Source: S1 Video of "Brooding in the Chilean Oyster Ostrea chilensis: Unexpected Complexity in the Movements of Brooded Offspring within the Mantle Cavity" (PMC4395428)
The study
Females of this oyster keep their young unencapsulated in the mantle (pallial) cavity, close to the gills, for about eight weeks. The authors cut a 3-4 mm hole in the shell, insert a 2.5 mm endoscope tip, and film food particles and offspring on the gill, in its dorsal and ventral food grooves (DFG, VFG) and near the labial palps, in brooding and non-brooding oysters.

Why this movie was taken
It shows a female brooding veligers, the advanced shelled stage, at the VFG, with food aggregations (microalgae plus gill mucus). It is white-light endoscopy with a round field of view and no fluorescent marker. Oysters were fed Isochrysis galbana at 17-18°C; red plastic particles (2-10 µm) were added in pulses during filming to help trace food. On-screen text names the subject and marks the anterior and posterior ends. No clock or scale bar is visible in the two frames seen; veligers in the study averaged 432 µm in shell size. Many frames are repeats, so playback speed is uncertain.

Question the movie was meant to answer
What happens to veligers and food aggregations at the ventral food groove, and if they move, in which direction and how?

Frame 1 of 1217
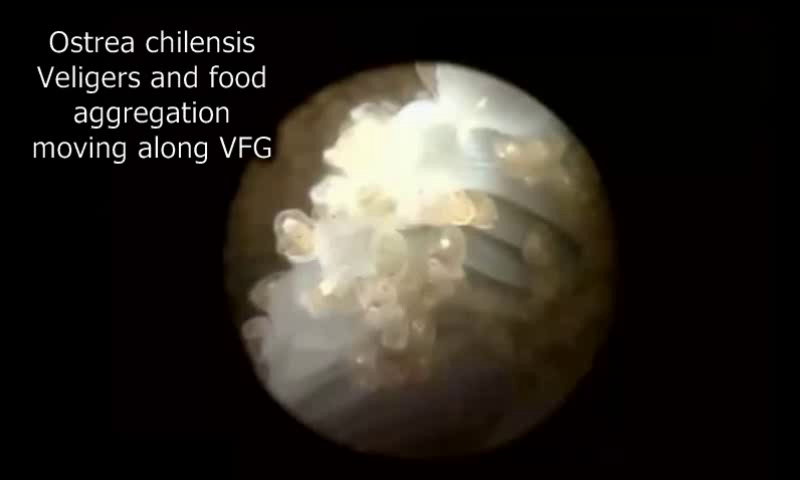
A brooding *Ostrea chilensis* female uses the same gill to feed herself and to share space with her young. In oysters generally, lateral cilia pump water between the gill filaments, laterofrontal cilia help retain particles, and frontal cilia carry them in mucus to the food grooves. Cilia in the ventral groove, along the gill's free edge, then carry the mucus-bound food anteriorly toward the labial palps and mouth. Unencapsulated veligers lie in the path of this conveyor. At several hundred micrometres they far exceed the algal cells, but they have shells and a ciliated velum, so they could be carried passively, swim, or feed on the mother's aggregations. The movie asks which of these happens, and in which direction.

At the start, the veligers are crowded on and around the gill margin, several apparently touching one another, with others scattered over the folded lamella, whose parallel ridges and furrows show beside them. Each has a translucent rim, probably shell, around denser contents that are probably viscera. The pale material among the veligers may be mucus-bound food, but glare hides its boundary with gill tissue. The crowding fits entrainment in a groove-borne mass, yet one frame cannot separate transport from resting or swimming, and I cannot make out an extended velum.

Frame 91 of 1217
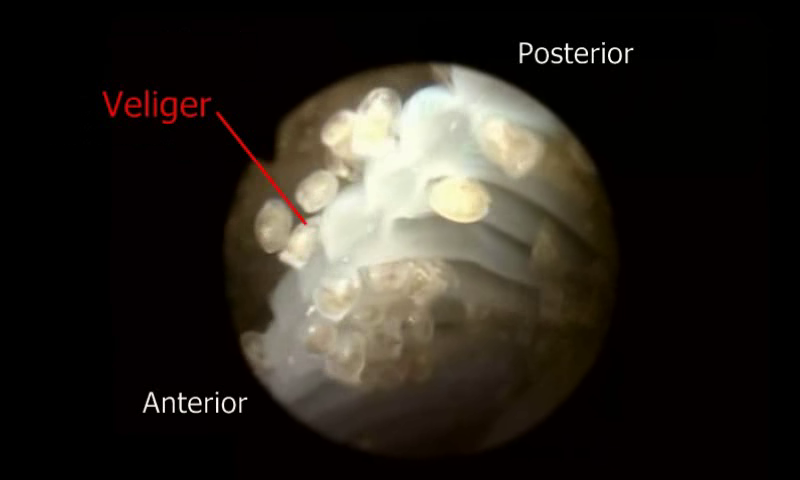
The ventral groove is now carrying veligers anteriorly, and fine material with them. One veliger on the near face of the margin can be followed step by step past the pale lobes toward the anterior end, while the gill folds beside it barely move, so this is transport along the gill rather than endoscope drift. The dense crowd at the margin thins to a loose file as veligers leave faster than others arrive.

A pair of bright flecks, much smaller than a veliger, slides the same way over the groove, about one shell length every 40 frames, with a veliger closing in behind. If they are bound particles or mucus, they cannot swim, so groove cilia probably pull both. Two veligers on the lamella stay almost in place, as does a clump in the furrow anterior to the lobes, which fits local traction better than a water current sweeping all the brood. Several veligers at the edge tilt and turn as they pass; a swimming contribution remains possible, since no beating velum is resolved.

The lobed pale material stays put as the veligers clear, so most of it is gill tissue, not food as I suggested earlier.

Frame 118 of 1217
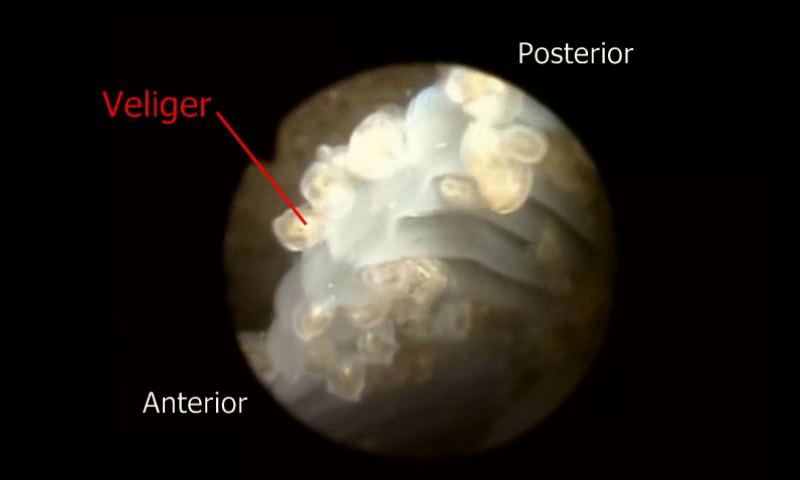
The steady anterior transport along the groove falters here, and individual veligers move in different directions. The file beside the margin bunches against the gill lobes instead of advancing. The two veligers nearest the label close up until they overlap, and from about the middle of the interval the marginal group barely moves. The groove cilia may still be beating, but they are probably losing traction on shelled bodies held against the lobes or one another.

One veliger leaves the posterior marginal clump, moves outward and posteriorly into the open cavity, and passes out of view. On the lamella, a veliger that had stayed put shifts posteriorly to join its neighbour, uncovering a smaller-looking one in the furrow. The anterior clump also loosens, some members edging anteriorly. With the gill folds nearly still, these unlike paths argue against one uniform conveyor; swimming or local water currents could explain them, but no velum is clearly resolved.

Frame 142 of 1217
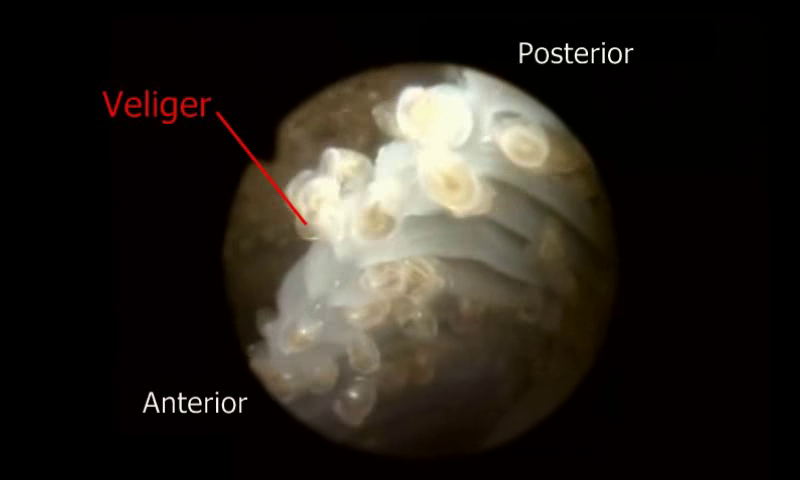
Anterior transport along the groove resumes behind the stalled leaders. The next veliger posterior to the labelled group advances, faster in the second half, and slides onto the near face of the margin beside them. Another large veliger follows along the edge. The lead veligers hardly gain ground; they pile up and turn against one another. This supports the earlier guess that the groove cilia kept beating and the halt was local, with shelled bodies probably jamming or losing their grip on the mucus.

On the lamella, two overlapping veligers part: one moves anteriorly and toward the margin, while the other slips back along the furrow and dims. Their neighbour and the gill folds stay almost fixed. The frontal cilia may be drawing only the veliger in contact with them, though swimming is possible. Most of the furrow clump holds while a few members farther anterior keep edging forward.

A translucent flap beside the large posterior veliger could be velum, mucus or another shell; no beating is resolved.

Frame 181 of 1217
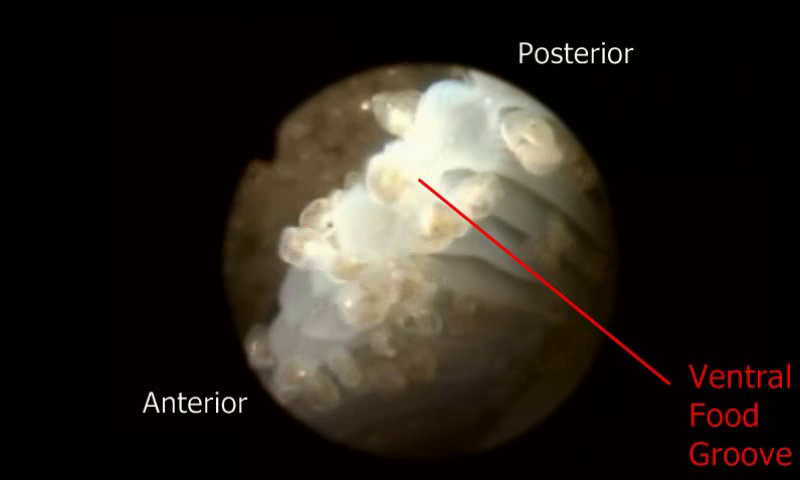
The ventral groove, now labelled along the margin the veligers have been following, is again hauling shelled young anteriorly. The large posterior veliger advances steadily along the edge and its inner neighbour follows more slowly. Ahead of them, another veliger slides forward into the gap between the stalled leaders and the furrow clump. The gill folds and a veliger on the lamella barely shift, although that veliger tilts, so traction still appears confined to the groove.

The jam at the front partly breaks. Early in the interval, at least one veliger apparently leaves the labelled group outward, and a ragged-edged one then lies beside the large veliger and ends up posterior to it. Such rapid counter-movement suggests swimming or an eddy; the ragged edge could be velum, but no beat is resolved.

A smooth pale mass between the veligers seems to shift forward with them. My earlier reading of the pale material as mostly gill tissue is therefore less secure: some may be mucus-bound food sharing the conveyor, or a gill lobe uncovered as veligers pass.

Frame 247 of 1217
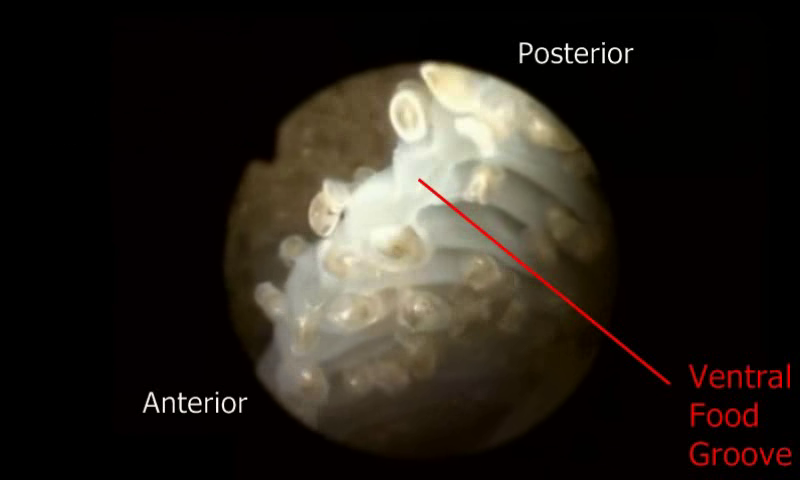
The ventral groove keeps carrying veligers anteriorly, but at unequal rates that depend on where each one sits. The veliger beside the label tip slides steadily along the near face of the margin, passes its slower inner neighbour and ends anterior to it. Another at the front edge also advances, while one on the outer rim stays almost in place. This patchiness fits ciliary traction that varies with contact, probably through mucus, better than bulk water flow.

The anterior furrow clump loosens: veligers that overlapped now lie separately, some farther out over the lamella. They may have slipped off the conveyor or swum. At the posterior end, the ragged-edged veliger turns to show an oval, bright-rimmed profile, and more veligers appear, replenishing the file.

As the marginal veligers move on, the pale surface behind them looks continuous with the gill, so much of it is tissue. A translucent fringe around the advancing pair changes shape with them and is probably mucus; no distinct food cord is resolved.

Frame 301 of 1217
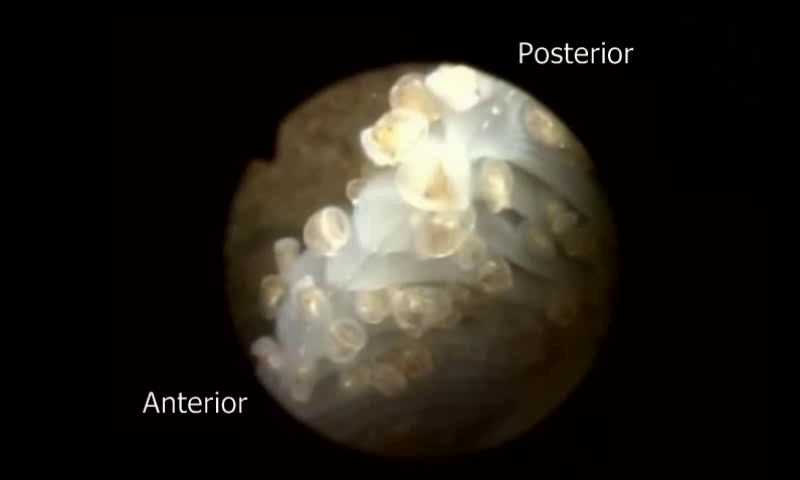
The ventral groove takes on a fresh batch of veligers from the posterior end and carries them anteriorly as a tight cluster. The cluster engulfs the ring-shaped veliger at the margin, then spreads into separate shelled bodies: the inner ones advance over the groove, while a ragged-edged one lags at the outer rim. Mucus may have held them together, but glare hides their contacts, so simple crowding is possible.

A tiny bright speck ahead of the cluster also slides anteriorly over the groove surface. If it is food, mucus or an added particle, the groove's own cilia are working here without help from veliger swimming, which supports the conveyor reading.

The earlier pair splits. The leader continues along the near face to the anterior group; its inner neighbour stalls, then apparently slips back toward the furrow and is hidden by the newcomers. The outer-rim veliger turns its rounded shell into view but barely advances, and the gill folds stay nearly still, so transport still depends on contact with the groove.

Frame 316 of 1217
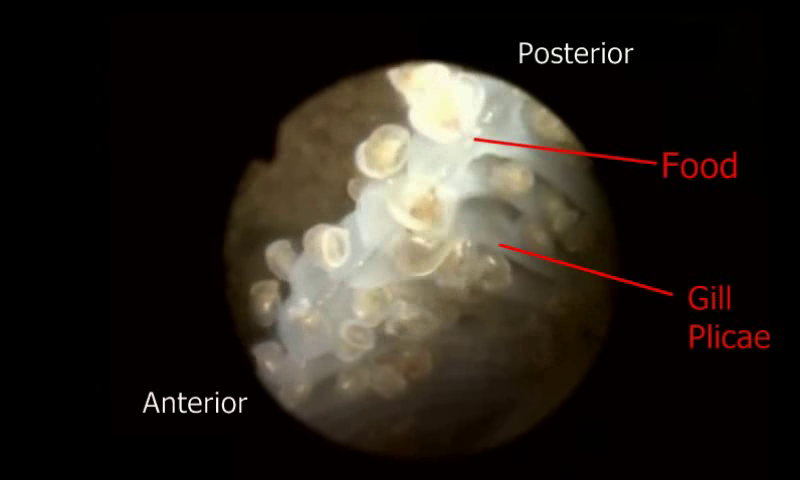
The ventral groove holds food beside the veligers it carries: the new label points onto the groove between the posterior clump and the large central veliger, with the gill plicae beside it. Two tiny bright flecks lie just posterior to the label tip, and a fine dotted thread runs along the groove near the ring-shaped veliger ahead. The labelled food could be such flecks bound in mucus, or the smooth pale film under the tip. The boundary between any film and the gill cannot be traced, so the label does not make the whole pale surface food.

The central veliger and its inner neighbour advance anteriorly together, slowly at first and more clearly toward the end, and the bright posterior clump closes in behind. This is what a shared mucus layer driven by groove cilia would produce, but the flecks near the label hardly move yet, so food speed is not shown here.

The outer veliger, ragged before, turns to show a smooth rounded rim and advances only slightly; the ring-shaped one ahead mostly rotates in place. A veliger over the plicae turns and shifts slightly away from the margin, which fits weaker hold outside the groove. No feeding or velar beating is resolved.

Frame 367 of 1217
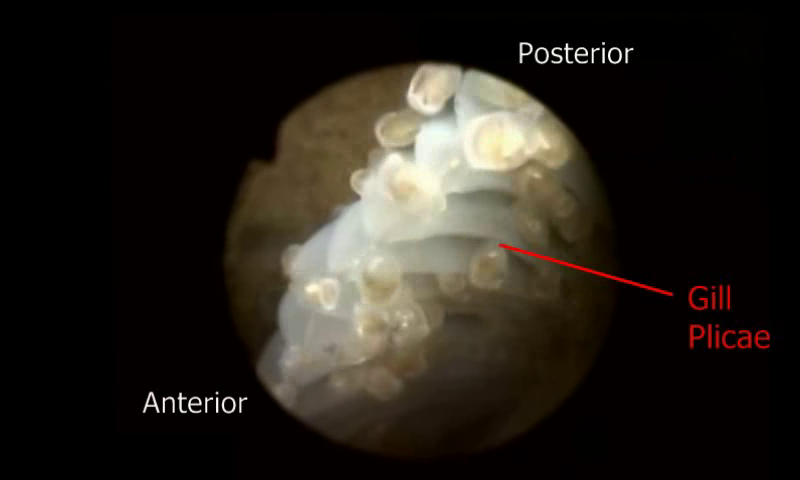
The ventral groove moves food and veligers forward together. A bright elongated fleck posterior to the food label slides under the label tip and on anteriorly, ahead of another large veliger that arrives over the posterior plicae. Meanwhile the central veliger continues until it joins the anterior group, and the bright posterior one takes roughly the place it left. Its elongated companion lags, rounds up as it turns, then moves back posteriorly, probably having lost contact with the groove or its mucus.

A translucent veliger goes the other way. The central veliger's inner neighbour fades from the lobe just as a newcomer appears outside the margin, so they are probably the same animal crossing the groove. It then lies posteriorly as a long body with a flared pale end and is gone, far faster than the groove carries anything. The flared end could be velum, but no beat is resolved; swimming or a posterior current off the groove would both fit.

The bared surface shows plical lobes running to the margin. The plicae themselves drift slowly posteriorly, against the convoy, so gill movement cannot produce the advances.

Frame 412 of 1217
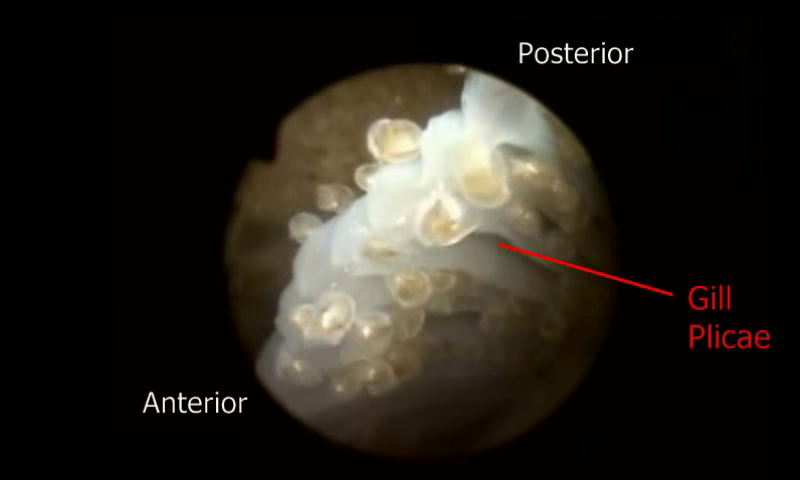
The ventral groove is feeding veligers anteriorly as a spaced file, each keeping its place in line. The bright posterior veliger moves steadily along the near face, turning as it goes, and a newcomer follows into roughly the position it left. The bright food-like fleck keeps its place just ahead of that veliger, advancing with it, which favours one moving layer of mucus. Ahead of them, the central veliger advances more slowly and inward. Its profile narrows and fades into the smooth pale material, so it is probably rolling edge-on while settling into the groove or its mucus, though blur and glare could exaggerate this.

Away from this track, behaviour differs. The large veliger on the outer rim only turns and shifts slightly, while the one posterior to it moves out of view posteriorly. Near the anterior group, one veliger emerges over the plicae and drifts posteriorly as its larger neighbour moves anteriorly. These opposed paths still favour local groove traction, with swimming or water currents outside it. The plicae go on drifting slightly posteriorly, which cannot account for the file's advance. A translucent crescent beside the bright veliger could be velum or its other valve.

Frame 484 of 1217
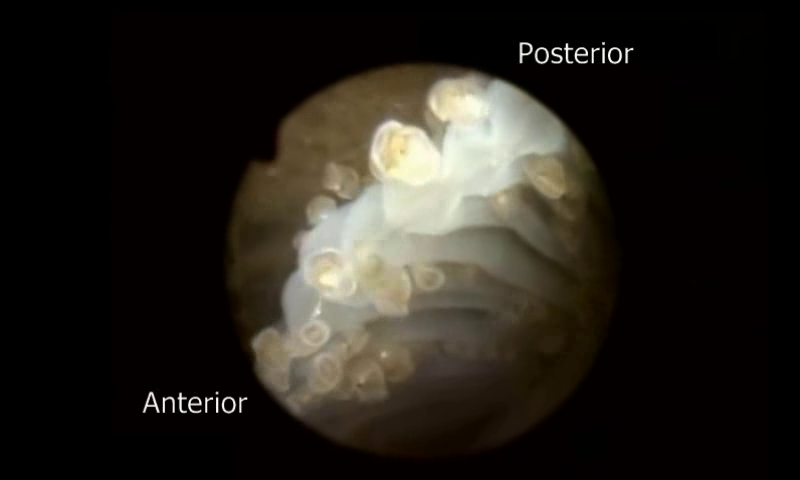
The ventral groove keeps its convoy moving, but one member leaves it. The bright veliger and its follower slide anteriorly along the near face in the same order and at similar rates, until the follower reaches a veliger waiting over the plicae. Ahead, the former leaders also advance and crowd at the anterior end, so the old jam has loosened. The plicae drift slightly posteriorly, against this movement, which supports ciliary traction along the groove, probably through mucus.

The narrow veliger ahead brightens as it rolls and shows a pale lobed outer end, probably velum. It then slips over the margin, turns posteriorly along the outer side and is gone within a few frames, several times faster than the convoy. Swimming or a current running posteriorly outside the groove would fit; groove traction would not. Its departure uncovers a thin bright strand leading forward from the bright veliger and moving with it, possibly a mucus thread.

The bright veliger turns to show a complete clear ring around its contents, so the crescent I thought might be velum is more likely shell. The large outer-rim veliger mostly turns in place while another arrives behind it.

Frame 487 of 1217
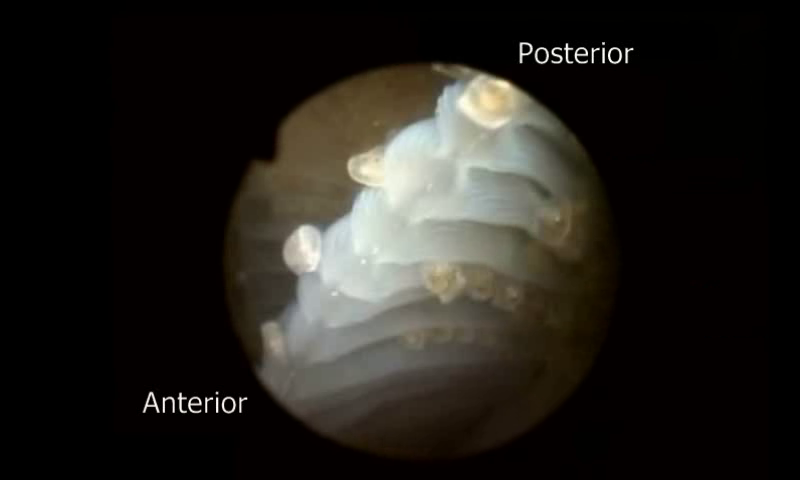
The movie cuts here to another moment, or possibly another stretch of the gill: the whole convoy vanishes at once and the folds take a new shape, so no veliger can be followed across and nothing can be said about speed.

This view shows the machinery better. The plicae end at the margin as rounded lobes, and fine parallel lines along them are probably individual filaments, which bear the cilia. Since these pale lobes are clearly striated tissue, much of the similar pale surface earlier was probably gill too, with food as small flecks or a thin layer in the groove.

The veligers occupy two places: a few sit widely spaced along the margin, one partly hidden behind a lobe, while others line up in the furrows between plicae, where the principal filaments run. In other oysters these troughs can carry material dorsally, but a companion film from the same study shows veligers moving along the principal filaments toward the ventral groove. The furrow veligers may therefore be on their way to the groove, or simply lodged. Tiny bright specks on the lobes could be particles, mucus or glints.

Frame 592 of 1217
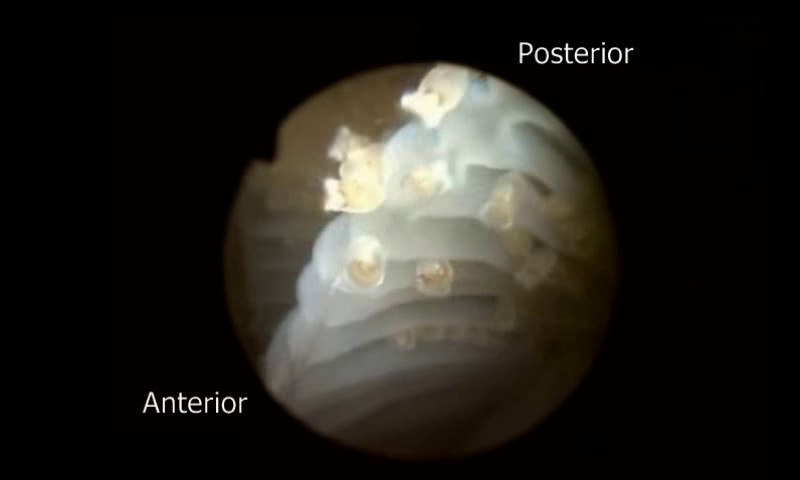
The ventral groove carries veligers and apparently finer material anteriorly together. A bright pair enters from the posterior end and rides the plical lobes, while the lobes hardly move. Tiny specks ahead of them advance at a rate similar to the round veliger on the margin. Since specks cannot swim, this points to a mucus layer driven by groove cilia.

Contact with that layer still matters. About halfway through, the leader of the pair slips off the track onto the outer side of the margin, slides back posteriorly and comes to rest against the veliger wedged behind a lobe, rebuilding a small jam; its follower stays on the lobes and keeps going.

Other veligers cross the groove altogether. One sweeps over the posterior plicae, passes blurred above the lobes to the margin, then shoots outward and posteriorly with a flared end, several times faster than the groove's cargo. A furrow resident then moves to the margin, apparently crosses it, spreads a pale lobed end and heads posteriorly to the jam. These ends look like extended velum, though no beat is resolved; swimming or a posterior current outside the groove could carry them. The next veliger in the same furrow moves up into the resident's place, so furrows can also deliver young to the groove. The row in the next furrow stays fixed.

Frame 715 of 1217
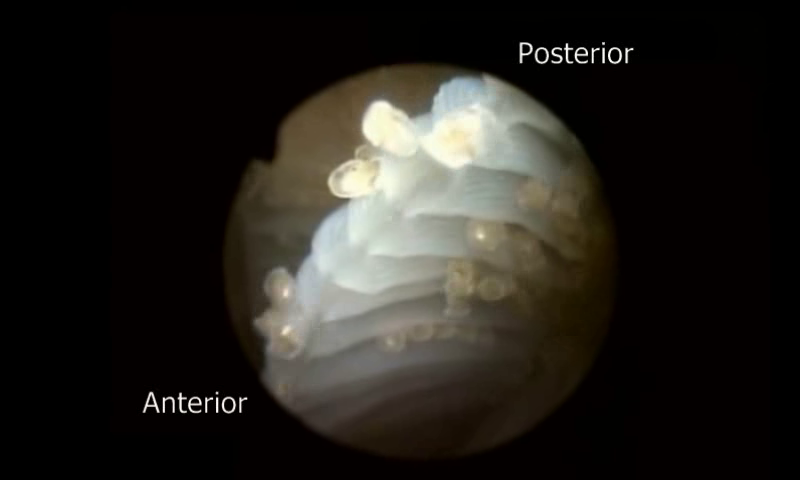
The ventral groove clears its middle stretch by carrying several veligers anteriorly as a train. The round veliger and its neighbour on the plicae slide along the lobes, the second drawing toward the margin, and a third from beside the posterior jam follows. By the end they are crowded at the anterior margin, while the lobes hardly move. Wispy translucent material spans the gaps between them partway through and travels forward with them. It is probably mucus, which would couple the shells to the ciliary conveyor.

Traffic off the groove runs the other way. One veliger sweeps blurred over the posterior plicae, crosses above the lobes to the margin and is gone posteriorly. Later the jam's flared member turns, moves outward and leaves posteriorly too. The same route has now been taken several times, so a standing current outside the groove becomes more likely, with or without swimming.

A smooth oval veliger stays lodged in the notch between lobes with another behind it. Two bright veligers then arrive from the posterior end, the inner one faster, and close in behind them. They show smooth outlines, so their vela may be withdrawn or turned from view; if withdrawn, their transport needs no swimming. The row deep in the furrow remains fixed.

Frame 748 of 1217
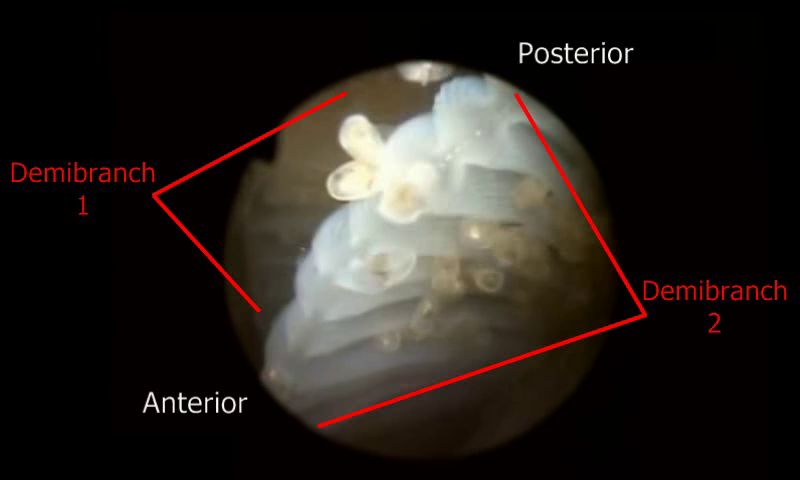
The ventral groove keeps delivering veligers to a jam it cannot clear. The inner bright veliger slides anteriorly over the lobes, slowing as it presses against the two already there; the lodged oval one holds, and the outer one is squeezed in beside it. Specks trailing the newcomer advance too, which again points to a mucus layer moved by groove cilia. The anterior group moves on, leaving at most one at the edge.

Two arrivals from the posterior plicae take other routes. One bright veliger crosses quickly behind the jam to the margin, then leaves outward and posteriorly, against the conveyor; swimming or an eddy is likely. A translucent one sweeps anteriorly over the furrow residents, soft in outline until it shows a clear shell rim on the lobes, so it may have travelled above the surface. The residents beneath hardly move.

The new labels place these lobes on demibranch 2, with demibranch 1 beyond, so veligers leaving outward here enter the space between neighbouring demibranchs, not simply open cavity.

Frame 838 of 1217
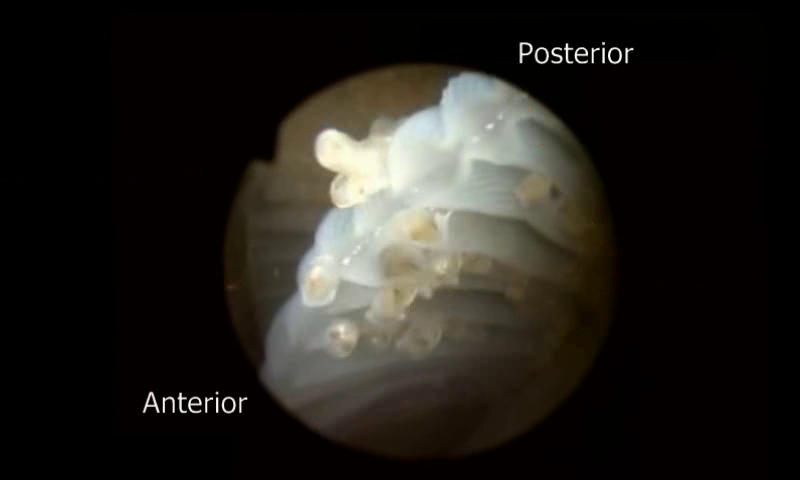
The ventral groove pulls one veliger out of the jam while the other two stay caught, so capture depends on position. The inner bright veliger slides anteriorly over the lobes, past the notch that holds its neighbours, slowing to little more than half its first pace by the end. A row of bright specks trails it at much the same rate, and more specks follow from the posterior end. Such orderly spacing is what particles bound in a mucus string would show, and it is the best sign yet that food and veliger share one ciliary conveyor.

Several furrow veligers now shift toward the margin, slowly at first and faster late on, while the plicae hardly move. Ciliary transport along the principal filaments toward the groove is a good candidate, as a companion film from the same study shows; crawling is also possible.

The translucent veliger that had swept over the lobes does not join the train. It crosses the groove, shows a pale lobed end outside the margin, then moves posteriorly past the jam and is gone between the demibranchs. Another flashes across the posterior plicae. No velar beat is resolved, so swimming and a posterior current outside the groove cannot be separated.

